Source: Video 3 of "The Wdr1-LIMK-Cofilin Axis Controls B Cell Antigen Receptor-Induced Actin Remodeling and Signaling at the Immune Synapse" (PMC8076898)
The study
The authors deplete or inhibit cofilin, which severs actin filaments, and its regulators Wdr1, LIMK and Cotl1 in mouse B cells. They examine actin organisation and B cell antigen receptor signalling when the cells meet immobilised antibody or antigen-presenting cells.

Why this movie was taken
It is one of a set comparing live actin behaviour between treatments; the matching control is a cell given non-targeting siRNA. Here an A20 mouse B-lymphoma cell was co-transfected with Wdr1 siRNA and F-tractin-GFP, a reporter that binds dynamically to F-actin (shown in greyscale, brighter means more reporter signal), 48 h earlier. The cell was added to a glass coverslip coated with anti-IgG, which engages its receptor. TIRF microscopy shows only the cell-coverslip contact site. Single panel, one image stated every 1 s for 10 min, although many frames in the file appear to be duplicates; the printed clock runs from 00:00 to 10:00 (min:s). Scale bar 5 µm.

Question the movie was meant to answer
How do the contact area and the F-actin in it, particularly at the cell periphery, behave over 10 min in a cell treated with Wdr1 siRNA?

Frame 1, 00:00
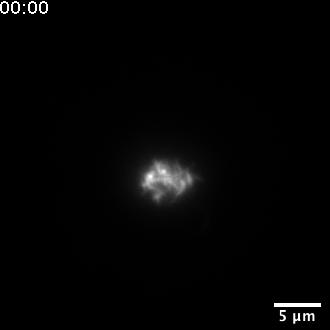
The A20 B cell is at an early stage of pressing onto anti-IgG, which binds its B cell receptors and so stands in for antigen fixed to a surface. In B cells generally, receptor signalling then drives Arp2/3-nucleated branched actin at the rim, pushing the membrane outward so that more receptors meet antigen. Cofilin severs older filaments, clearing the centre and recycling monomers, and Wdr1 (Aip1) helps cofilin-decorated filaments come apart (PMC4443854). Control A20 cells spread radially on anti-IgG and usually end with a dense peripheral actin ring around an actin-poor centre (PMC6591008). The experiment asks whether a cell given Wdr1 siRNA, where disassembly should be slowed, can still build and renew that rim; how far Wdr1 is depleted in this particular cell cannot be seen.

At the start the cell touches the coverslip over a patch about 5–6 µm long and 4 µm wide, roughly 17 µm². F-tractin reports F-actin throughout this patch as a coarse mesh of clumps and short strands, with two brighter foci and a thinner pocket, but no continuous ring or cleared centre. The ragged edge, with a faint spike on one side, probably reflects microvilli or ruffles making first contact. The matched control cell's recording opens on a fuller patch of about 100 µm², but the time since each cell landed is unknown, so the small footprint does not yet reveal a Wdr1 effect.

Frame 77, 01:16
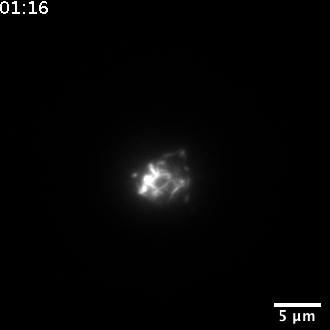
The cell is rearranging its actin rather than spreading. After 76 s the main contact is still about 5–6 µm long and 4 µm wide, and the rim has advanced only locally, by roughly 1 µm on one flank. There, short spikes appear from about 00:12–00:24 and come and go. By 01:16 a thin strand reaches a separate F-actin spot, with other spots scattered along the edge. These are probably tips of filopodia or microvilli touching the anti-IgG, so the cell is probing without a continuous Arp2/3-driven sheet. Over the same clock time the matched control cell doubles its contact, from about 100 to 200 µm².

Inside, the diffuse mesh coarsens into thick strands, and F-tractin intensifies most on one side, though membrane settling closer to the glass could add to that brightening. A small actin-poor pocket, visible from about 00:38, is now enclosed by a loop of strands, but it is not a cleared centre. Filaments that persist and bundle would fit slowed cofilin–Wdr1 disassembly, with less actin recycled to the rim. That remains a guess, since a slow-starting control cell could look similar.

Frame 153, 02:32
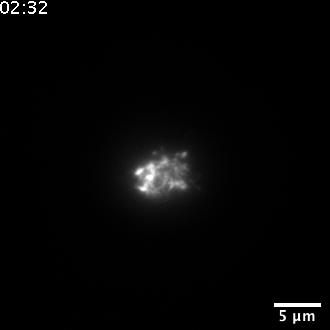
The cell is mainly filling in its existing footprint, with a slight gain at its edges: the contact stays about 6 µm long, its area reaches about 21 µm², and the dense flank has moved out by about 0.7 µm. On the flank that had held only scattered spots, short F-actin strands multiply from about 01:28 and merge into a mesh by 02:20. On the opposite side, the isolated spot becomes a short strand by 01:40, joins the main network by 01:54 and remains as a bright edge focus. The cell has probably turned probing contacts into attached membrane with actin beneath, although membrane settling closer to the glass would look similar.

F-actin rearranges, but not quickly. The dominant thick mass has split into separate foci and peripheral strands shift, yet much of the fine pattern at the edge is still recognisable after 40 s and the centre holds even better; the loop around the small pocket endures, though fainter. The matched control's pattern loses half its similarity within about 10–20 s. Slower filament renewal could explain the difference, but movement and turnover cannot be separated here and the control is spreading fast. Faint spikes still appear beyond the rim, but no continuous ring or cleared centre forms. Actin assembly continues without producing coordinated outward spreading, consistent with, but not proof of, impaired Wdr1 function.

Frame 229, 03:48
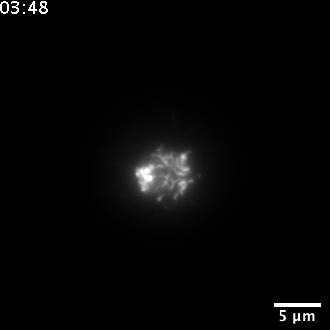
The cell now gains ground, as separate F-actin strands at the edge rather than as a continuous sheet. Spikes on the dense flank at 02:44–02:56 are gone or shortened by 03:10. From about 03:24, short strands reach the glass along another edge, and the edge opposite that one also creeps out, so the contact's narrow axis widens from about 4.5 to 5.5 µm, its area rises from about 21 to 26 µm² and the footprint becomes rounder. The new strands are probably ruffles or microvilli laid down on anti-IgG.

Actin becomes more polarised. On one flank, the foci fuse again from 03:10 into a bright mass that lasts to 03:48, so their earlier splitting was temporary. Across the contact, the mesh sharpens into short, curved strands with dim gaps. The loop around the pocket survives to about 03:24–03:36, then becomes hard to distinguish, so it was long-lived but not fixed.

Slowed filament disassembly could favour such a mass and bundled strands, as could local assembly or closer adhesion. The clear contrast with the matched control is in spreading: that cell already covers about 400 µm². Its centre is still its brightest region at this clock time, so the lack of central clearing here is not yet abnormal.

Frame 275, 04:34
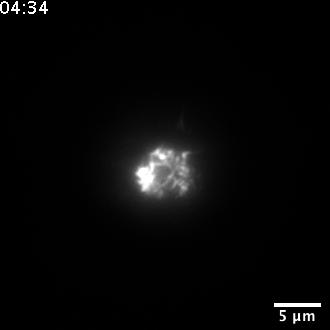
The cell gains F-actin across the whole contact while exchanging ground between edges, so its area stays near 26 µm². Along the edge that had just advanced, strands join into a thin arc at 03:56, but the arc is gone by 04:04 and this edge pulls back by roughly 0.5–1 µm. The edge facing it meanwhile moves out by about 0.5 µm. Faint streaks 2–3 µm beyond the rim also come and go, probably protrusions dipping toward the anti-IgG without securing attachment.

F-tractin jumps between 04:04 and 04:12, most on the edge next to the dense flank, where a new focus appears and lasts to 04:34, and in the opposite half, where signal rises by about a quarter. The flank mass follows, becoming brighter and more solid mainly after 04:16. Arcs now outline a dim, off-centre pocket about 1.5 µm wide, but it retains hazy signal and the bright rim is one-sided. Because distant parts of the contact brighten within seconds of each other, the membrane may have settled closer to the glass; assembly or slowed disassembly could add to it. Strands on the opposite flank keep rearranging, so any Wdr1 loss has not frozen the network.

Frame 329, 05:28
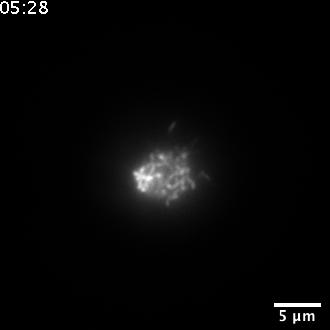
The cell loses sharp F-actin signal across its whole contact while its concentrated flank mass opens up. The dense mass holds until about 05:00, then opens into separate strands by 05:28, though it remains the brightest region; its F-tractin falls by about a sixth, and that of the opposite half by about a fifth. This weakens the idea of a stable accumulation caused by blocked disassembly. Haze from actin above the contact hardly changes, so bleaching is an unlikely cause: filaments probably disassembled, moved apart or lifted slightly from the glass, and the changed architecture shows that real rearrangement was part of it.

Before this loss the contact had grown from about 26 to 30 µm² by 05:00, and it largely keeps that area. Opposite the mass, a strand appears at the edge by 04:44, thickens into a bar by 05:00, then shifts outward and fragments. Short outlying strands persist beyond the rim, one about 2 µm away, probably filopodial contacts that last longer than before but do not recruit a continuous sheet. Strands cross the former pocket, so central clearing has reversed. Actin is being redistributed, still without a peripheral ring.

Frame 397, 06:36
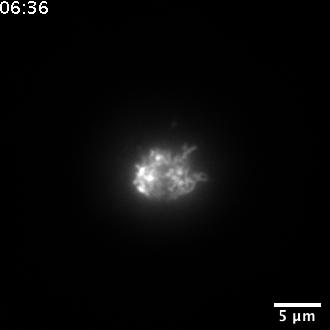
The cell is converting one of its outlying probes into attached contact, while its main footprint edges outward only slowly, by about 0.2–0.5 µm on several sides. The short F-actin strand beside the flank opposite the dense mass brightens between 05:52 and 06:02, connects to the network by 06:12 and becomes a small looped lobe by 06:36. Nearby, a spike lengthens to about 2 µm by 06:02, persists for over 30 s and forks near its tip, perhaps a stable filopodium or folded ruffle. The most distant strand, by contrast, shrinks to a faint spot by 05:52.

F-tractin recovers on both the dense flank and the opposite half between 05:40 and 06:02, so the preceding dimming was reversible and not bleaching. The dense flank then resolves into several foci along the rim. This side seems to gather actin repeatedly, probably through local nucleation, slowed disassembly or both. The edge between the two flanks becomes smoother, and a hazy, dimmer zone separates them by 06:24, but actin still crosses it. Longer-lived protrusions fit reduced Wdr1 activity, yet adhesion to anti-IgG could also stabilise them.

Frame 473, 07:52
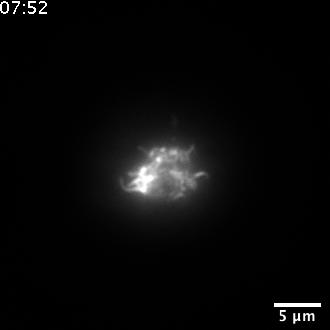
The cell is gathering F-actin into one flank and extending finger-like protrusions from it, rather than a broad sheet. The flank foci stay separate until about 07:14, then fuse by 07:24 into a mass as bright as the one at 05:00 and somewhat broader, still intact at 07:52. Between 06:48 and 07:00 a thin spike advances about 1.5 µm past the old rim. Two or three more strands follow by 07:28, and the longest curls into a hook. Reaching past the old edge argues against simple retraction fibres, so these are probably filopodia or folded ruffles. Tip-to-tip reach grows to about 9 µm, but the main footprint does not broaden and draws in between some protrusions. Loose, filopodia-like actin with poor spreading is also what A20 cells show when Arp2/3 is depleted or inhibited (PMC6591008), so this edge may lack enough branched actin, whatever the cause.

The looped lobe on the opposite flank collapses by 07:14 and becomes a single strand by 07:40, so it did not last as spread membrane. A dim, hazy pocket forms beside the mass, but its surrounding rim is uneven and broken. Slowed disassembly could favour such bundled actin, but local nucleation or adhesion to anti-IgG could too.

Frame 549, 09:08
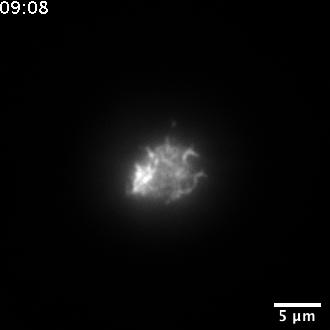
The cell withdraws the protrusions from its dense flank and pushes out the edge between its two flanks. The long hook is gone by 08:04, so that protrusion had no lasting hold on the anti-IgG; it either retracted or lifted off the glass. The F-actin mass behind it strengthens to its peak near 08:10, then loosens from about 08:30, though it remains the brightest region. The edge between the flanks advances by about 0.5 µm along much of its length by 08:44 and rounds up, studded with short spikes, taking the contact from about 37 to 42 µm². This is slow, but more coordinated than the isolated probes.

Across the contact, a clump that brightens at 08:04–08:16 and the foci along the neighbouring edge dissolve by about 08:44 into thin strands and haze. Filaments are therefore still being dismantled or moved, even if Wdr1 is low. From 08:44 a thin actin arc joins up along this margin, reaching the base of a bent spike that has persisted throughout, while another short protrusion curls into a hook. The arc is the nearest thing yet to a peripheral band, but it covers only part of the rim and its own edge hardly moves. The former pocket is now crossed by fine mesh, so the centre is not cleared.

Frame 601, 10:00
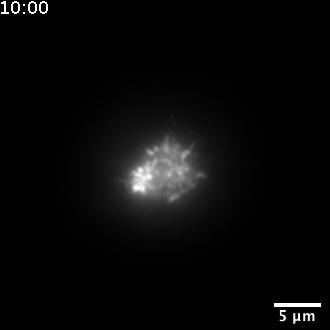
The cell ends the movie still remodelling F-actin within a footprint that has grown but stays very small. The main contact is now about 7 by 6.5 µm, against about 5–6 by 4 µm at the start, so its area has more than doubled, from roughly 17 to 41 µm². The growth was one-sided: the dense flank and the edge beside it moved out by about 1.5–2.5 µm, while the remaining edges hardly moved. By 10 min the matched control cell covers about 540 µm². The dense flank here opens into looser strands by 09:24–09:34, then regathers into bright clustered foci by 10:00. The side stays actin-rich while its architecture changes within tens of seconds, which favours repeated local reorganisation over one static, undissolved mass.

The opposite arc thins and breaks, leaving a short bar, so it was not an early peripheral ring. The hooked protrusion straightens into an outward spike by 09:34 and the bent spike persists, but neither brings a sheet forward. An inner arc now partly outlines a hazy pocket about 2 µm wide beside the dense flank, a partial clearing at most.

Poor spreading, spiky edges and no continuous ring fit impaired cofilin–Wdr1 disassembly, probably through less actin recycling to the rim. Filament turnover was not measured, though, and one cell cannot establish the cause.

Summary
Anti-IgG engages the B cell's receptors. In control B cells, Arp2/3-driven branched actin then usually pushes the rim outward, while cofilin and Wdr1 dismantle older filaments, clear the centre and recycle monomers. This Wdr1 siRNA-treated cell is first seen at 00:00 on a patch of coarse F-actin mesh about 5–6 by 4 µm. By 02:32 it had filled gaps within that patch, with the densest actin on one flank. It then spread slowly and unevenly: the dense flank and the edge beside it moved out by about 1.5–2.5 µm over the movie, while the other edges barely moved. The flank mass was bright and solid by 05:00, loosened by 05:28–05:40, regathered, peaked near 08:10, loosened again to 09:34 and clustered by 10:00. Protrusions reached out, including a hook at 07:52 that was gone by 08:04, but none led a broad sheet forward; the one coordinated advance, of about 0.5 µm, came at 07:52–08:44. The contact ended near 7 by 6.5 µm. Actin was active but poorly coordinated, as slowed filament recycling might produce, although turnover itself was not measured.

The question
The movie answers the descriptive question clearly for this cell. Its contact more than doubled, from about 17 to 41 µm² between 00:00 and 10:00 (about twofold by a stricter outline that ignores haze), but stayed small. By the same outline the matched control cell went from about 100 to 540 µm², and the DMSO control of the companion experiment from 45 to 180 µm². The cofilin siRNA cell, from about 24 to 58 µm², resembles this one in its poor spreading. Peripheral F-actin stayed spiky, broken and one-sided (05:28, 07:52, 10:00). Partial arcs appeared at 03:56 and 08:44–09:08, but no continuous ring formed. Hazy pockets appeared without lasting central clearing. The controls start out filled with actin too and develop a thin rim and dimmer interior only after several minutes of spreading. The movie only partly addresses Wdr1's role, because knockdown in this cell and filament turnover are not shown, the recordings start at unknown times after landing, and each treatment is one cell. A slow-spreading control cell, or TIRF missing membrane held above the glass, could contribute to the appearance. Arp2/3 loss also gives filopodia-like edges and poor spreading in A20 cells (PMC6591008), so the look of the edge does not by itself point to disassembly.

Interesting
1. The same flank stays actin-rich from 02:32 to 10:00 despite repeated remodelling. It may hold a lasting polarity or receptor-signalling site. Confidence in the asymmetry is high, in its cause low. Imaging receptors, Arp2/3 and the centrosome together would test this.

2. The fine actin pattern persists longer here than in the other cells: it keeps about half its similarity for roughly a minute, against about 10–20 s in the matched control and in the cofilin siRNA cell. Slower filament renewal without Wdr1 could explain this, but the cofilin siRNA cell does not show it, the DMSO cell was nearly as persistent before it spread, and flow during spreading also erases a pattern. Confidence in the difference is moderate to high, in its cause low. Photobleaching recovery or single-filament speckles in cells matched for spreading would test it.

3. That flank alternates between compact and loosened actin, with no regular period. Some of its changes, such as the dimming after 05:00 and recovery by 06:02, occur across the whole contact, so the membrane moving toward or away from the glass may contribute alongside nucleation or myosin contraction. Confidence is moderate that it reorganises repeatedly. A membrane marker, plus Arp2/3 or myosin II inhibition, would help.

4. Some protrusions recur or persist at nearly fixed places: a bent strand beside the opposite flank at 05:28, 07:52 and 10:00, and a faint outlying strand about 2 µm beyond the rim. They may be anchored on anti-IgG without enough branched actin to fill between them. Confidence is moderate about location, low about mechanism. Membrane and receptor labelling, fascin or formin inhibition, and a non-receptor adhesive coating could test it.

